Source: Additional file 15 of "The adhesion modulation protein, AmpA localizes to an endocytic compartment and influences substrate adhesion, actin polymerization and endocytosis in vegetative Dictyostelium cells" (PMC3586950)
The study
The authors compare wild-type, ampA knockout and AmpA overexpressing Dictyostelium discoideum amoebae during vegetative growth, and test what AmpA does in migration, substrate adhesion, the actin cytoskeleton and uptake of fluid from the medium.

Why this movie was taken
It is the wild-type reference for movies of AmpA overexpressing cells filmed in the same way. The live cells carry a blasticidin-resistant plasmid expressing GFP fused to the actin-binding domain of ABD120 (green), which marks polymerized F-actin; nothing else is labelled. Cells sat overnight in growth medium in chambered cover slips and were imaged on a confocal microscope. Single panel, 9 frames, no printed clock. The matching figure legend gives one image every 20 s for 5 min, but the general methods give 5–10 s, so the interval for this file is uncertain. Scale bar 10 µm.

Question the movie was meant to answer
How does F-actin at the edge of a wild-type cell change over time as the cell takes up medium by endocytosis, and where on the cell does this happen?

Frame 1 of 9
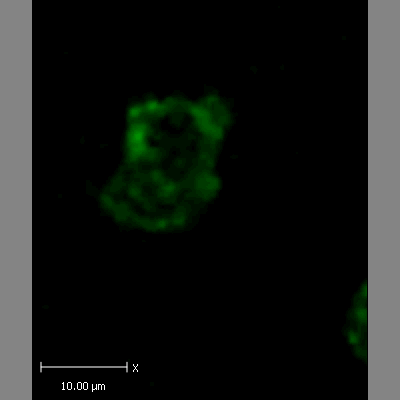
This growing Dictyostelium amoeba lives in liquid medium and feeds largely by drinking it. In axenic strains, Ras and PI3K signalling is known to define a patch of membrane, and Arp2/3-driven actin polymerization around its border raises the walls of a cup, which usually grows as a cup rather than from a linear ruffle [PMC7614961]. The cup closes into a macropinosome, which keeps its actin coat for only some seconds [PMC7616836]. Smaller, clathrin-dependent uptake also recruits actin, in brief spots. The same actin pool builds pseudopods, cortex and substrate contacts, so the ABD120 reporter shows where filaments are but cannot by itself identify uptake, especially with no fluid marker. The movie asks where and how long actin gathers at the edge of a wild-type cell, as the baseline for AmpA overexpressers.

At the start, the cell, roughly 16 µm long, has an uneven F-actin cortex. Filaments are densest in patches along one flank and corner of its narrower end. At the opposite corner, an actin band lies beneath a small, dimmer bulge, possibly a ruffle or forming cup, though a pseudopod would look similar. The broad end carries a thinner, beaded rim with internal spots, perhaps ventral actin foci or endocytic structures. The actin-poor interior probably holds the nucleus and vacuoles. No uptake can be assigned yet.

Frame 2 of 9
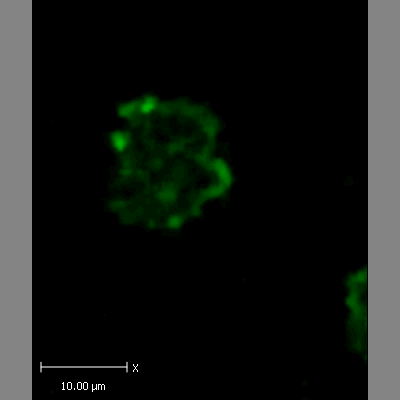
The cell is dismantling F-actin at one part of its edge and building it at others, as expected if short-lived Arp2/3-driven networks draw on a shared actin pool. The band and dim bulge at one corner of the narrower end are gone, leaving a thin cortex. No actin-ringed vesicle lies inward of it, so a retracted ruffle or pseudopod, or one that left the focal plane, fits better than completed uptake.

On that same flank, the diffuse patch nearer the broad end has become a strong crescent about 4 µm long, bowed outward around an actin-poor pocket. If the pocket holds cytoplasm, this is a small protrusion; if it holds medium, a closing cup.

On the opposite flank, the broad patch has resolved into a compact spot, separated from the actin-rich corner by a notch. These could be two lips of an open cup cut in section, or simply neighbouring projections. The next frames should show whether either pocket moves inward.

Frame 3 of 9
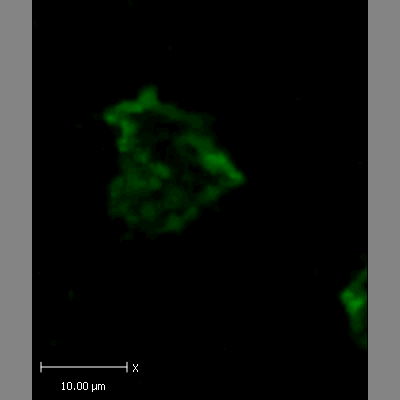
The cell is pushing out at several corners, and actin polymerization there probably drives the membrane forward. The crescent has sharpened into a pointed tip about 1.5 µm farther out, with dense F-actin along one side and a fainter band running back into the cell. Its enclosed pocket has not become an actin-ringed vesicle moving inward, which favours a pseudopod or ruffle over a closing cup, though closure between frames or outside this plane remains possible.

At the narrower end, the actin-rich corner has extended and the neighbouring bright spot has become a blunt projection. Across the notch, F-actin now forms a nearly continuous lining from the corner to the former compact spot. This makes an actin-lined, open concavity more plausible, but its lips have not met, and two projections with cortex between them would look alike.

The broad end stays actin-poor at its rim, with shifting weak internal foci. Uptake is still unproven.

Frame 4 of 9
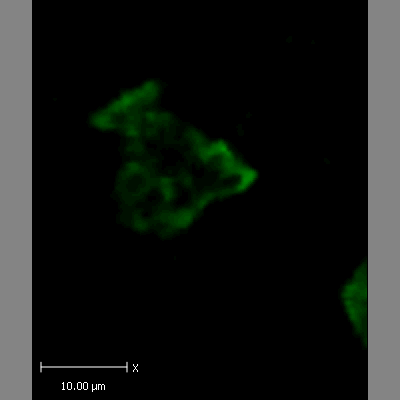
The cell is extending two competing actin-rich fronts, a state common in growing amoebae without a steady direction of travel. At the narrower end, the corner and blunt projection have merged into one straight F-actin edge about 8 µm long, whose corner has moved out nearly 2 µm. The lining of the flank concavity beside it has largely faded without its lips meeting, which weakens the open-cup reading there. Those filaments probably disassembled, freeing actin for the new front.

The pointed tip has also advanced about 1.5 µm. Its F-actin now wraps both sides of a dark pocket, next to a second, arched band on the flank. The pocket appears to open toward the cell interior, so actin-poor cytoplasm in a pseudopod fits best, though a cup cut in section remains possible.

The broad end shows rounder dark areas outlined by weak signal, perhaps vacuoles or older endosomes excluding the reporter. None can be traced from a cup at the edge.

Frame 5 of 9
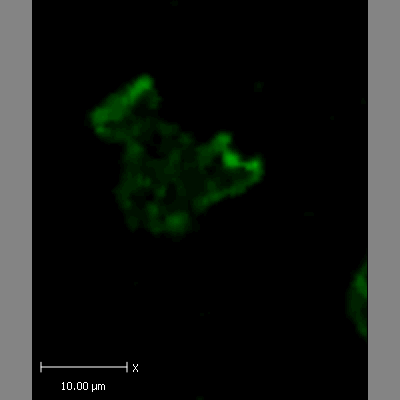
The cell has folded one of its two fronts into an outward-facing hollow, the best candidate so far for an early macropinocytic cup. On the side protrusion, the outer flank that ran nearly straight from the arched band to the pointed tip is now indented. Two F-actin-rich projections stand about 5 µm apart, with the brightest spot at the base between them, roughly 1 µm deep. Arp2/3-driven ruffles could be raising lips around a patch of membrane. Equally, the pseudopod may be splitting in two, with cortex left between the halves. The dark pocket seen earlier now merges with the actin-poor interior of the protrusion, which supports cytoplasm rather than trapped medium.

At the narrower end, F-actin has sharpened into a dense band along the straight edge, which has advanced less than 1 µm, as a pseudopod front would. In the broad end, the outlined dark areas have changed shape, so they cannot be followed as individual vacuoles. Whether the new lips meet is the test of uptake.

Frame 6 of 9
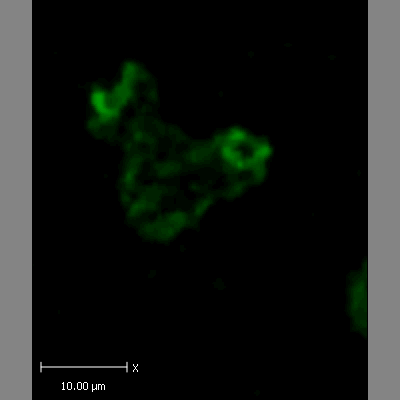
The cell now appears to be closing a macropinocytic cup on its side protrusion, the strongest evidence of uptake so far. The two lips have drawn about 1 µm closer, and F-actin now bridges the hollow between them, making a nearly complete ring around a dark space about 2 µm wide. Because this space was open to the outside one frame ago, it probably holds medium, which weakens the split-pseudopod reading. The ring is faintest on its outer side, where the mouth was, so closure may be recent or incomplete. Without a fluid marker, one plane cannot exclude a cup still open above or below.

At the narrower end, the straight front has folded into an actin-lined hollow roughly 2 µm deep, with lips about 5 µm apart. That front, which I compared to a pseudopod, may instead have been an early cup or a ruffle becoming one. The two sites suggest that protrusive edges can turn into cups within one interval. Inward movement and loss of the actin coat would confirm uptake.

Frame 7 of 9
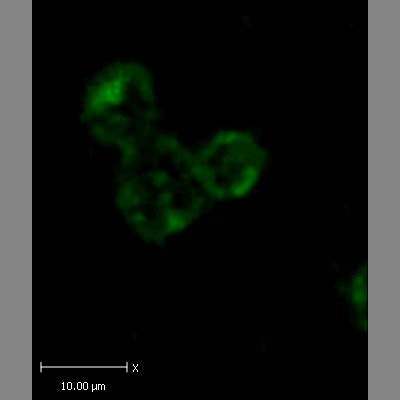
The cell has dismantled the tight F-actin ring on its side protrusion, as expected when a sealed macropinosome sheds its coat, though a cup that reopened or left the focal plane would also lose its ring. The protrusion is now a rounded lobe, about 8 µm across, with a thin F-actin rim and its brightest crescent on the outer edge, on the side nearer the broad end. Weak signal fills much of the lobe, which suggests cytoplasm with unbound reporter more than one huge medium-filled vacuole. Small dark spaces within it might be uncoated macropinosomes, but none can be traced to the ring. Uptake here is therefore likely but unproven.

At the narrower end, the hollow has become a convex bulge. A dense F-actin patch 3–4 µm long lies where the hollow was, and a dimmer layer 1–2 µm thick lies beyond it. The lips may have folded together over medium, but no lumen is visible. Alternatively, pressure may have pushed membrane off the hollow's cortex as a bleb, leaving the old cortex behind as an F-actin scar; Dictyostelium blebs are known to favour concave edges and leave such scars [PMC5532237].

In the broad end, an F-actin patch has condensed at the edge, perhaps contractile cortex or a substrate contact.

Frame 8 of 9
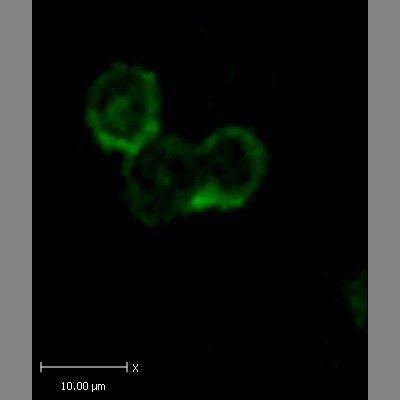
The cell has drawn the dense F-actin structure of its narrower end inward while a new actin rim closes around it. The patch has become an internal C about 2 µm deeper in the lobe, roughly half as bright as before but similar to much of the outer rim, while the lobe's outer edge has hardly moved. This inward shift fits a macropinosome moving in with its actin coat, and it fits equally well the old cortex of a bleb dissolving behind a new one. The C has no clear actin-free lumen, so it is a second uptake candidate, not a proven vesicle.

The lobe, 8–10 µm across, is ringed by F-actin that is densest where it meets the cell body. This could be a large cup cut in section with its base at the neck, but the labelled interior fits cytoplasm better. A separate cell touching this one is unlikely, because no such barrier crossed the neck one frame ago.

The side lobe's dark interior now opens into the body, supporting cytoplasm. The strongest F-actin fills the notch between it and the broad end, probably a new ruffle or contractile cortex. The broad end has lost its edge patch and retracted about 2 µm.

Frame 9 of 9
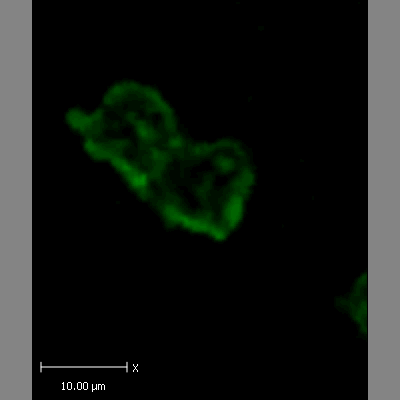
The cell has opened the actin barrier at the neck and is drawing in its former broad end, as actomyosin contraction might do, while new fronts form. The neck has widened from about 3–5 to 8 µm. Only weak patches still cross it, which weakens both the cup-base and the separate-cell readings, though the patches could still mark a contact. Dense F-actin now runs in two stretches along the straight flank left where the broad end was pulled in. One lies beside the narrower lobe and is as bright as the former neck band, so some of that band may have swung out to the flank. This could be contracting cortex, but myosin II is not labelled.

The side lobe pushes out a pointed corner 3–4 µm beyond its old edge, lined by F-actin on both sides, probably a pseudopod or ruffle. The narrower lobe bears a new F-actin-filled knob about 2.5 µm wide, a small protrusion or possibly a cup lip. The internal C is gone, and the remaining internal spots lack a clear ringed lumen, so none can be called a macropinosome.

Across the movie, edge F-actin gathers in short-lived patches and hollows on protruding lobes. Frame 6's ring remains the best uptake candidate, unproven without a fluid marker; the uncertain interval prevents reliable lifetimes.

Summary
A growing Dictyostelium amoeba builds protrusions, cortex and drinking cups from one pool of actin, and GFP-ABD120 reports where filaments gather. Over nine frames (about 160 s at 20 s intervals, or 40–80 s at 5–10 s), the cell kept moving F-actin around its edge.

In frames 1–2 it lost an actin band at one corner and built a crescent on the same flank. In frames 3–5 it extended two actin-rich fronts, one a straight edge at the narrower end and one a side protrusion that became indented. In frame 6 both fronts were hollowed, and the side hollow became a nearly complete actin ring around a space about 2 µm wide. By frame 7 that ring was gone, both fronts had become rounded lobes, and a dense patch lay where the other hollow had been. In frame 8 that patch had become an internal C about 2 µm deeper, and a dense band crossed the neck of the narrower lobe. In frame 9 the neck had opened, the former broad end had been drawn in, and F-actin lined the straight flank it left, lined a new corner and filled a new knob.

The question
The movie answers this partly. It shows well where edge F-actin changes: mostly on the protruding fronts, in patches, bands and hollows that usually reorganise within one or two frames, while the broad end stays mostly weaker until it is drawn in. The link to endocytosis is only suggestive. Frames 5–7 show the best candidate, an indentation that becomes an almost closed ring, around space that was outside the cell one frame before, and then loses it, as a closing macropinocytic cup would. A reopened cup, or a ruffle leaving the focal plane, could look the same. Frames 6–8 give a second, weaker candidate, the hollow at the narrower end whose F-actin moved inward; a bleb leaving its old cortex behind fits as well. In Ax2 cells, about two macropinosomes form per minute [PMC7614961], so one or more closures in this time would be ordinary. No vesicle with a clear lumen can be followed inward, no fluid marker shows uptake, and the uncertain interval prevents reliable lifetimes.

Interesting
1. Both fronts turned concave by frame 6. Protrusions may convert into cups, perhaps when Ras/PI3K patches form on them; a pseudopod is occasionally taken over by a cup in Ax2 cells [PMC7614961]. I am fairly sure of the shape change and unsure of the cause. Imaging a PIP3 or active-Ras reporter with ABD120 and fluorescent dextran in 3D would test it.

2. Both fronts became rounded lobes by frame 7, and at the narrower end F-actin was left behind a dimmer margin that then gained a rim. Cytoplasmic pressure may swell a bleb from a concave edge, as known in Dictyostelium [PMC5532237], or these may be large cups cut in section. Confidence is low. Fast volumetric imaging with a membrane marker would separate these, and myosin II inhibition would test the role of pressure.

3. The broad end usually had less edge F-actin than the rest of the cell, and was drawn in as the two lobes came to form the cell's long axis. It may act as a rear that loses to competing fronts, with myosin II pulling it in; the F-actin-rich flank left in frame 9 would suit that. Confidence is moderate for the retraction and low for the mechanism. Labelled myosin II, myosin-null cells and many tracked cells would test this.

